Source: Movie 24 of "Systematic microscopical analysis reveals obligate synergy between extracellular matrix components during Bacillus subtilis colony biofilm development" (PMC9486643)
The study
The authors grow colony biofilms of B. subtilis NCIB 3610 and of mutants lacking extracellular matrix components on agar at 30 °C, and film how the biomass grows and moves.

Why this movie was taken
It is one of a set comparing strains in regions at and just inside the expanding edge. This strain lacks bslA, which encodes a hydrophobin-like protein that coats the colony. About 20% of the founding cells make GFP constitutively (grey to white) and 80% are unlabelled, for contrast. It is a single-panel confocal view, probably of the biofilm-agar interface seen from below (the other set views the air side). The printed clock runs from 12 h to 26 h 42 min, about 18 min between frames. Scale bar 100 µm.

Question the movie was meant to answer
Without BslA, how does the biomass near the colony edge change and move over time, if at all, and in which direction?

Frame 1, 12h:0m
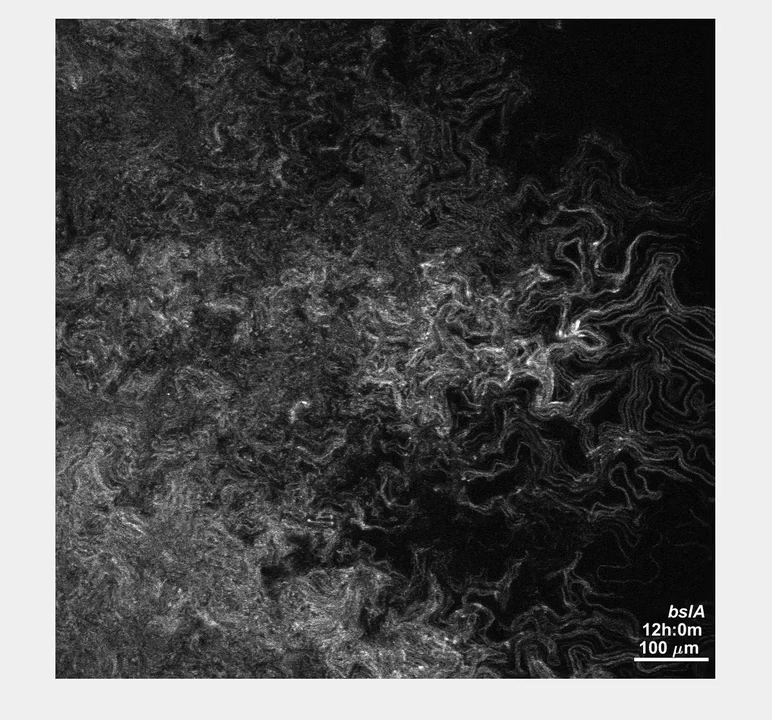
This is a young *B. subtilis* colony spreading over agar, probably seen at its base. In biofilms of this species, many cells stop swimming and stay joined end to end after division. They also secrete exopolysaccharide and TasA fibres that bind the biomass together, while BslA self-assembles into a water-repellent coat at the colony's surface. Growth, and probably osmotic water uptake by the matrix, pushes the biomass outward. This mutant should still make the polysaccharide and fibres but lacks the coat, so the movie tests whether biomass near the edge still grows and shifts without it.

At 12 h the cells are already in long chains. GFP-expressing lineages toward the periphery form continuous threads that run side by side through bends and hairpins, as expected when chains elongate everywhere along their length, meet resistance and buckle. Further inside, the threads shorten into a dense, finely tangled mat, probably because older biomass has been folded and packed repeatedly. Labelled and unlabelled lineages remain in patches, so local descent still shapes the pattern. Dark regions could be unlabelled cells, which are most of the founders, or bare agar, so the true margin is uncertain. One frame cannot show movement; the folds record only past growth.

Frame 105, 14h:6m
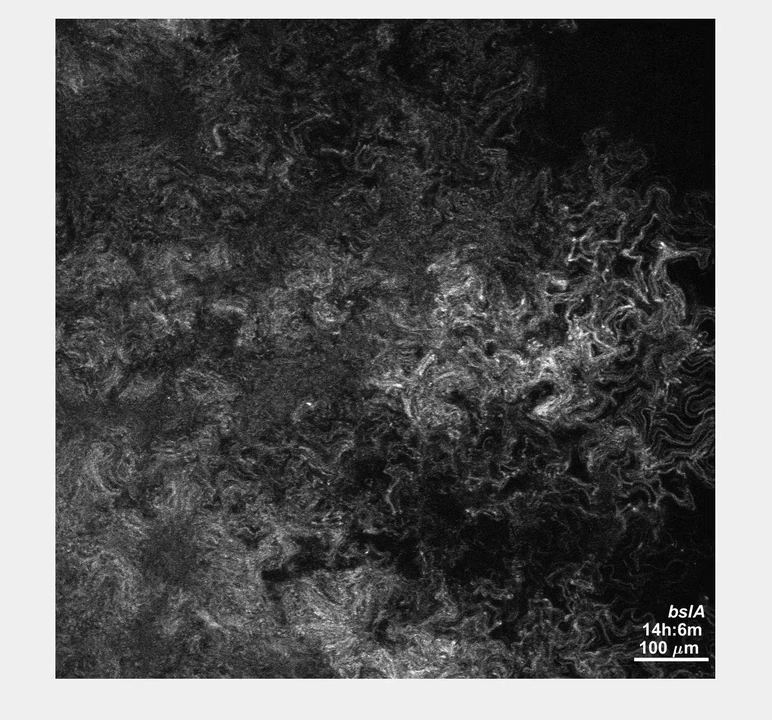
The chains near the edge keep elongating, and their growth goes two ways: the whole outer zone creeps outward while its threads fold. Over these two hours much of it shifts outward by about 10 to 15 µm, some bundles by more than 20 µm, and the pace drops from roughly 10 to under 5 µm per hour. Long, gently curved GFP-expressing threads sharpen into kinks and hairpins as they move, and unlabelled gaps between them shrink from about 60% to a little over a quarter of the outer zone. Each chain probably lengthens by division all along itself, as chaining *B. subtilis* does, and friction with the agar makes it buckle (PMC6533293). Push therefore adds up toward the free margin, while extra length that cannot travel becomes folds.

Further inside, outward displacement fades to 2 µm or less in the innermost mat, which is probably hemmed in by its neighbours or growing slowly at this plane; growth into layers above would go unseen. One rounded patch in this quiet mat steadily loses labelled signal, so something there is already changing. So far, losing BslA does not prevent chaining, buckling or outward creep, but without wild type here its contribution cannot be judged.

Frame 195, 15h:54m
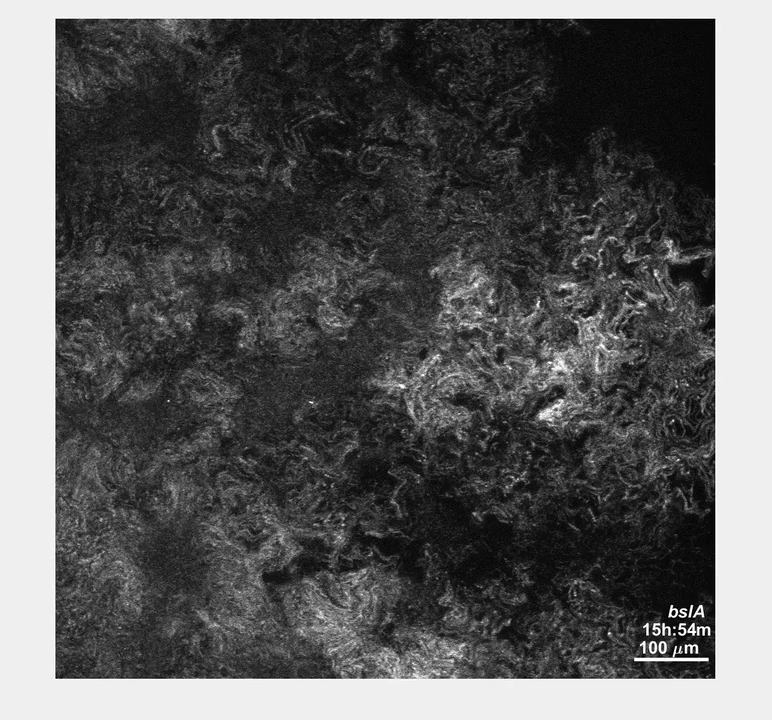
The biomass near the edge keeps moving outward while it compacts. The outer zone travels about another 8 to 9 µm, at 4 to 6 µm per hour, and the bright inner wedge and the arcs of threads beside it ride outward with it by about 10 µm. Displacement still fades inward to almost nothing in the innermost mat, so the outer biomass is being pushed as a connected layer whose push comes from growth across its whole width.

At the same time the chains crumple into the spaces between existing folds. The stacked waves of the outermost GFP-expressing threads close into a finer mesh, a dark triangular pocket between bundles shuts, and the unlabelled gaps shrink from about a quarter to a tenth of the outer zone. This filling is smooth and slows as room runs out, with no sudden collapse, which supports the idea that the finely tangled inner mat is a later stage of the same folding. Friction and surrounding biomass probably turn part of the growth into compression, which chains could relieve by buckling upward. Some loss of distinct threads could reflect that, or packing finer than the optics resolve; a single plane cannot tell. The rounded patch of the inner mat goes on darkening.

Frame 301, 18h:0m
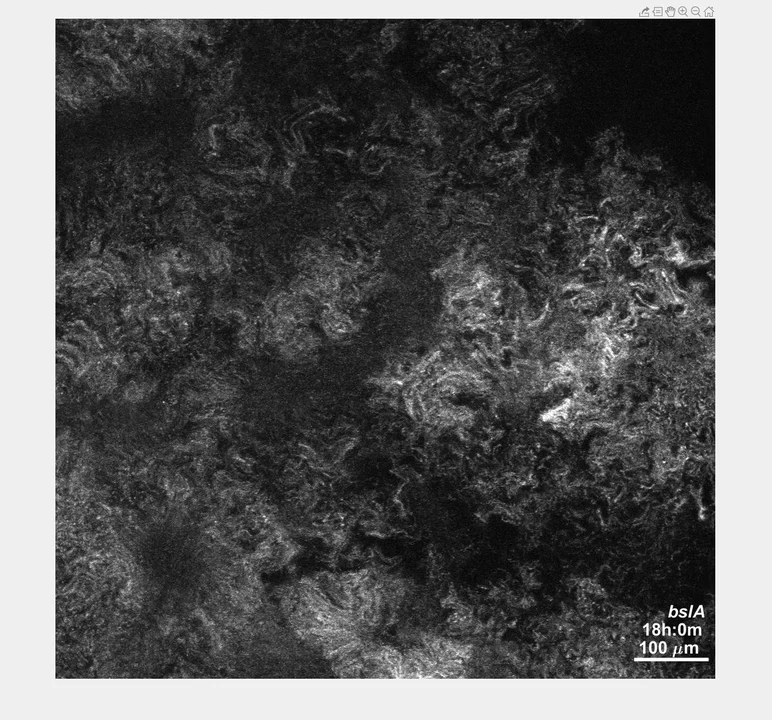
The colony base now begins to move in two directions. The outer zone still creeps outward, by about 8 to 11 µm in these two hours, while the innermost mat, still until about 16 h, starts to slide inward and covers about 3 to 5 µm. Between them lies a belt with almost no net motion. Opposite movement within one field means that the biomass itself is stretching apart or gaining material across that belt, which a shift of the whole preparation could not produce.

Near the edge, chains pack into the last gaps: the dark slot beneath the outermost GFP-expressing bundle narrows, threads just inside it blur into a speckled mesh, and unlabelled gaps fall to a few per cent of the zone. With little room left to buckle sideways, growth probably still pushes the outer layer toward the free margin, whereas the older, tightly packed interior may be yielding elsewhere. A clue lies in the inner mat, where the rounded patch has become a dark spot about half as bright as its surroundings, with chains lined up radially around it. Biomass may be lifting off the agar there and drawing in its neighbours, although an expanding unlabelled lineage could also darken it.

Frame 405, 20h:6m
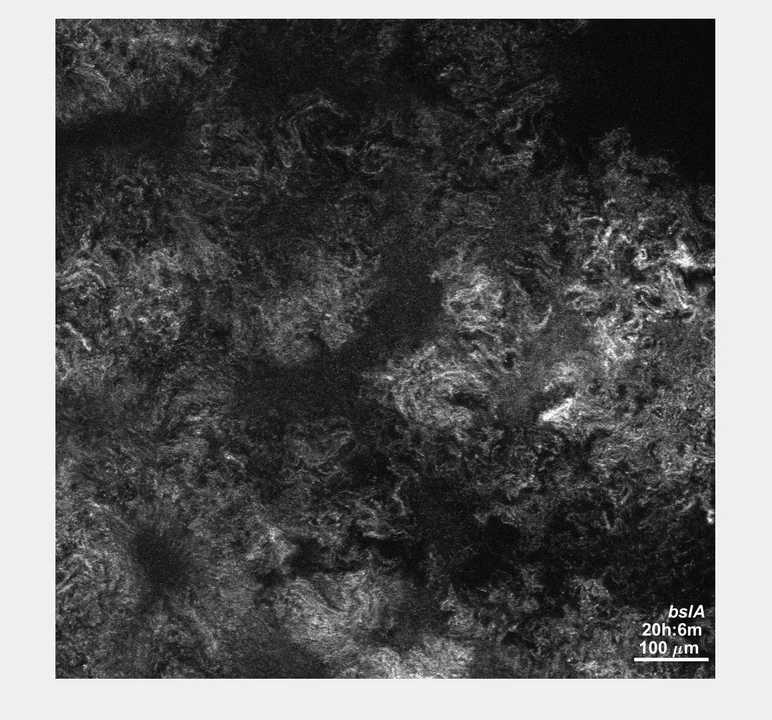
The inward slide of the interior speeds up and spreads toward the edge, while the outermost biomass is still creeping out. Innermost chains travel about 10 µm inward over these two hours, and one labelled lobe at the inner side moves 15 to 20 µm obliquely toward a diffuse dark gap. Biomass midway to the margin has only just turned round, drifting inward by a few micrometres. The outermost GFP-expressing bundles still gain about 6 to 8 µm outward, slower than before, and the wedge about 3 µm. The turning point is thus moving outward through the colony, as if the interior were pulling on, or no longer supporting, each zone in turn.

In the outer zone a pair of parallel threads beside the dark slot is squeezed together, so compression continues there. Further inside, threads become more distinct, and the fan-shaped labelled patch loses its long streaks and folds into a compact whorl. The dark spot darkens only slightly more, but it now moves inward too, with chains still radiating from it. Crowded biomass probably buckles away from the agar at the spot and along the gap, drawing neighbouring chains in; an expanding unlabelled lineage or a small focus change could also contribute to the darkness.

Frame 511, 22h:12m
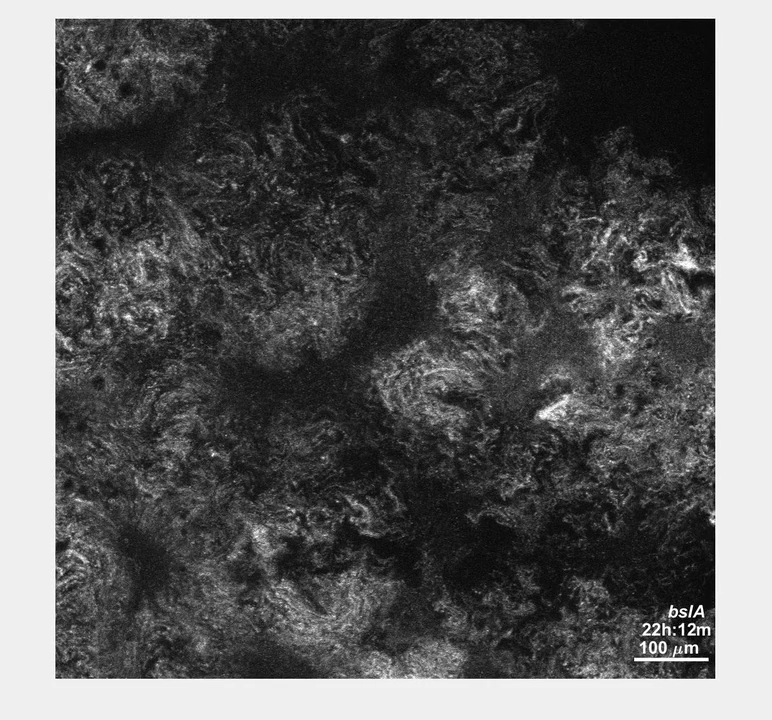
The reversal reaches the edge. The outermost labelled bundles gain only another 1 to 3 µm and come to a halt at about 21 to 22 h, and the wedge just inside them has turned and slips inward by about 4 µm. Behind them everything moves inward, faster with distance from the margin: roughly 7 to 11 µm in the middle and about 20 to 25 µm in the interior, or about 10 µm per hour. The early push from growth is thus overtaken by a pull or release that lies toward the interior.

The inner lobe moves fastest, about 30 to 35 µm toward the dark gap beside it, which narrows. The radially lined dark spot drifts inward by nearly 20 µm and becomes less round. These differing directions favour convergence on a few lines, where chains probably buckle off the agar, over uniform drift.

A smooth dark patch replaces fine labelled texture inside the outer bundle, so chains have probably left this plane or been displaced by unlabelled ones. Tangled inner patches resolve into distinct curled threads, and small round dark spots among them become clearer. These may be pockets of matrix, fluid or unlabelled cells; a slight focus shift could add to the sharper contrast.

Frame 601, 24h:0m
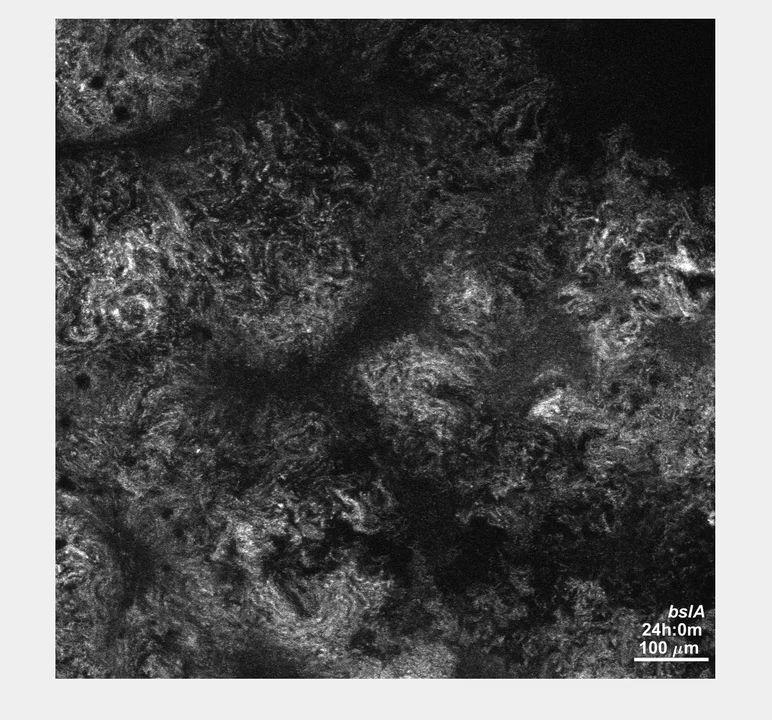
Nearly the whole field now moves inward as one graded sheet. The outermost bright folds have only begun to retreat, by 1 to 3 µm, the wedge slides inward by about 8 µm, and the arch and small round pockets in the interior travel about 20 to 25 µm, steadily, at more than 10 µm per hour. One stretch of margin still edges outward by a few micrometres, so this is no drift of the preparation.

The motion is not uniform. The arch approaches a nearly stationary labelled patch, narrowing the dark band between them, while a lobe in another inner region advances roughly 25 to 35 µm obliquely into a diffuse gap that sharpens into a thin seam. Such convergence probably marks lines where compressed biomass lifts off the agar and pulls its neighbours in. Folds seen at the base of other *B. subtilis* colonies likewise have dim middles flanked by bright walls (PMC7823598). The bands here are dim but brighter than the black area off the labelled margin, so they may hold light from biomass lifted out of focus, or loose swimming cells in a channel, which frames 18 min apart cannot resolve. Unlabelled cells filling them remain possible. Losing BslA evidently does not prevent collective motion, though wild type is needed to judge its extent.

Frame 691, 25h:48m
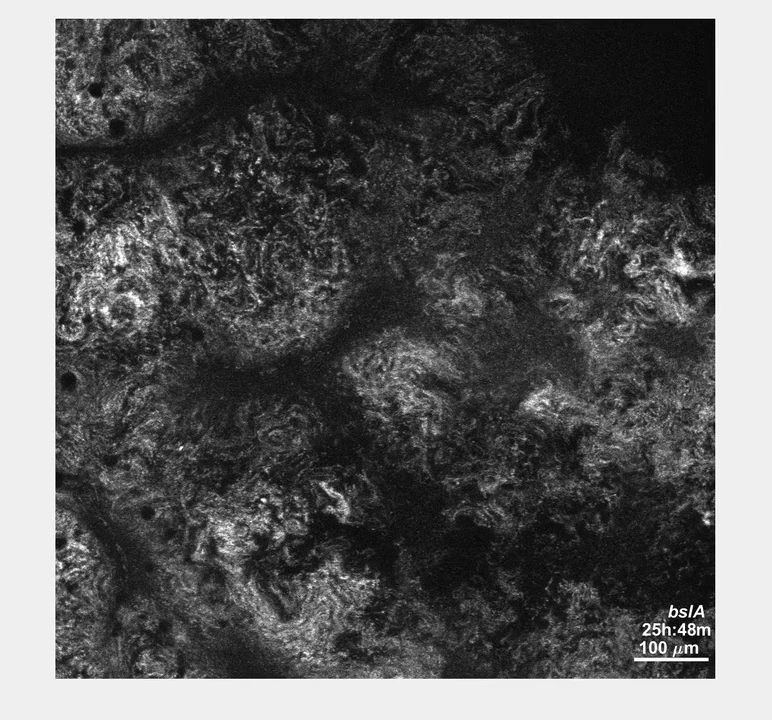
The retreat now includes the edge. The outermost labelled folds move inward by about 5 to 8 µm, roughly 3 to 4 µm per hour, and the bright wedge by about 15 µm, both faster than before, while the arch, the twisted bright thread and a small round pocket travel about 20 to 26 µm at a steady 11 to 14 µm per hour. The interior thus keeps its pace as the outer zone begins to catch up, as expected if pull is passed outward through entangled chains and matrix until the margin yields.

Motion toward the dark bands comes from more than one direction: pockets in the inner lobe move about 13 to 20 µm toward the thin seam that bounds it, slower than before, while the arch closes its band from one flank against a patch that hardly moves. The radially lined spot has stretched into an elongated band, with a few short bright threads left inside it. That favours linear folds, where compressed chains probably buckle off the agar and draw in their neighbours, over isolated foci. Unlabelled lineages could still fill these bands.

More round pockets can be made out, sharper and somewhat larger, perhaps fluid or matrix collecting among the chains. Without BslA, the biomass near the edge is now carried inward.

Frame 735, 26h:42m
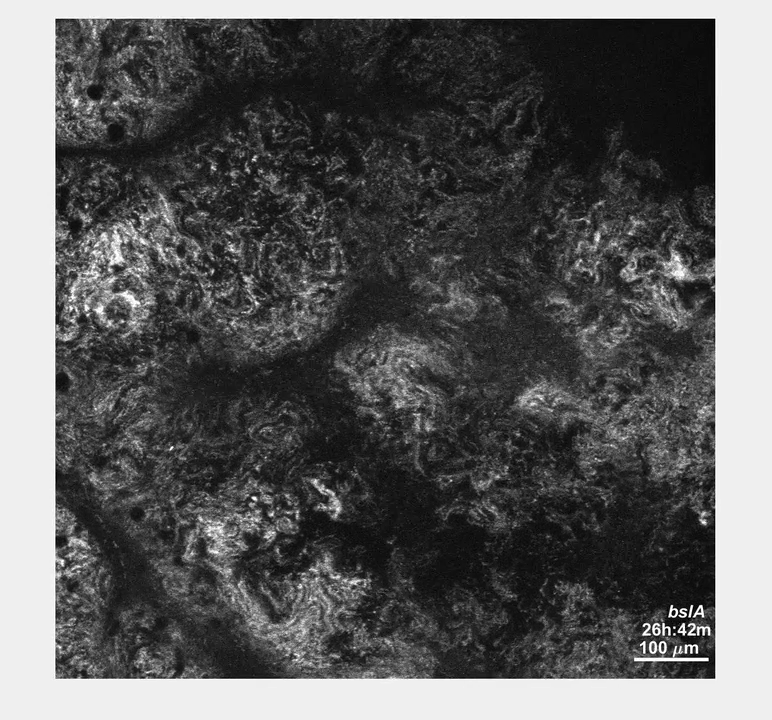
The sheet is still sliding inward, and the edge is going with it. In under an hour the twisted bright thread and a round pocket among the chains each travel about 13 µm, the wedge about 10 µm and the outermost labelled folds about 5 to 8 µm, so the outer zone now moves at half the interior's pace, its fastest retreat so far. The folds keep their shapes as they move, so matrix and entangled chains probably bind them into one material that slips over the agar.

The sheet advances on an innermost lobe whose own pocket hardly moves, so the dark band between them takes up the motion. At the thin seam, pockets drift only about 5 to 7 µm toward it, slowing as the seam tightens. This fits biomass lifting off the agar along folds, though only a view of height could confirm it. One part of the labelled margin has merely stopped, so the retreat is not equal all along the edge.

Without BslA, then, the biomass near the edge first crept outward while folding, then reversed: inward motion began in the interior, spread toward the margin and finally drew the outer zone back. Only wild type can show what BslA changes.

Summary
*B. subtilis* cells that stay joined after division form chains, which lengthen throughout while neighbours, matrix and friction with the agar restrain them, so growth becomes both push and folding. Without BslA, the GFP-expressing chains near the margin were long, parallel threads at 12 h. Over the next four hours the outer zone crept outward while its threads buckled, and the gaps between them shrank smoothly from about 60% to 10% of that zone; by 18 h almost none remained.

The interior then took over. From about 16 h the innermost biomass slid inward while the outer zone still moved outward. The turning point spread toward the margin, passing the middle at about 18 h and the outermost folds at about 21 to 22 h. By 24 h nearly the whole field moved inward as a graded sheet, with the interior at about 10 to 15 µm per hour. It converged on dark bands, one of which grew from a dark spot that was already forming by 14 h. Compressed biomass probably lifts off the agar there, but no height was imaged.

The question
Answered for this strain at this plane: the biomass moves, first outward and then back toward the interior. The outer zone advanced by about 25 to 35 µm, fastest at the start (about 10 µm per hour) and slowing to a halt by 21 to 22 h. It then retreated by about 15 µm by 26 h 42 min, and was still speeding up. The interior hardly moved outward and then travelled roughly 50 to 80 µm inward; the wedge nearer the edge went about 20 µm out and 30 µm back. One stretch of margin only stopped. Inner lobes converged on the bands from other directions. The true edge remains uncertain because unlabelled cells are invisible and some chains leave the field. In companion movies labelled *epsH* and *tapA tasA*, with the same clock, biomass shifted by little more than 1 µm per hour after 16 h, which suggests that this collective reversal needs polysaccharide and TasA fibres rather than BslA. One plane of uncertain side, without wild type, cannot show what BslA changes.

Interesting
1. The dark spot began as a rounded patch losing labelled signal by 14 h, before any inward motion, and later stretched into a long dark band. A local buckle may seed a fold that then spreads and pulls the sheet in. Folds at the base of other *B. subtilis* colonies have dim middles and bright walls (PMC7823598). The shape change is clear; lifting is a moderately confident guess. Labelling all cells with a second fluorophore and imaging in depth would separate lift-off from an unlabelled lineage or a channel of swimming cells.

2. The reversal travelled outward through the colony, crossing about 600 µm in five to six hours. I am sure of the order, not of its cause: folds in the interior may pull successive zones as grip on the agar fails, or outward growth pressure may fade. Cutting the sheet between interior and margin, varying agar stiffness, or velocity mapping with beads in the agar would test this.

3. Round dark pockets became clear among inner chains from about 22 h, multiplied, and travelled with the biomass. Similar dark spots are visible late in the companion *tapA tasA* movie, so they are probably not peculiar to losing BslA. They may hold fluid, matrix, gas or unlabelled cells; I have low confidence in any of these. A fluorescent dextran, a matrix stain and reflection imaging could distinguish them.

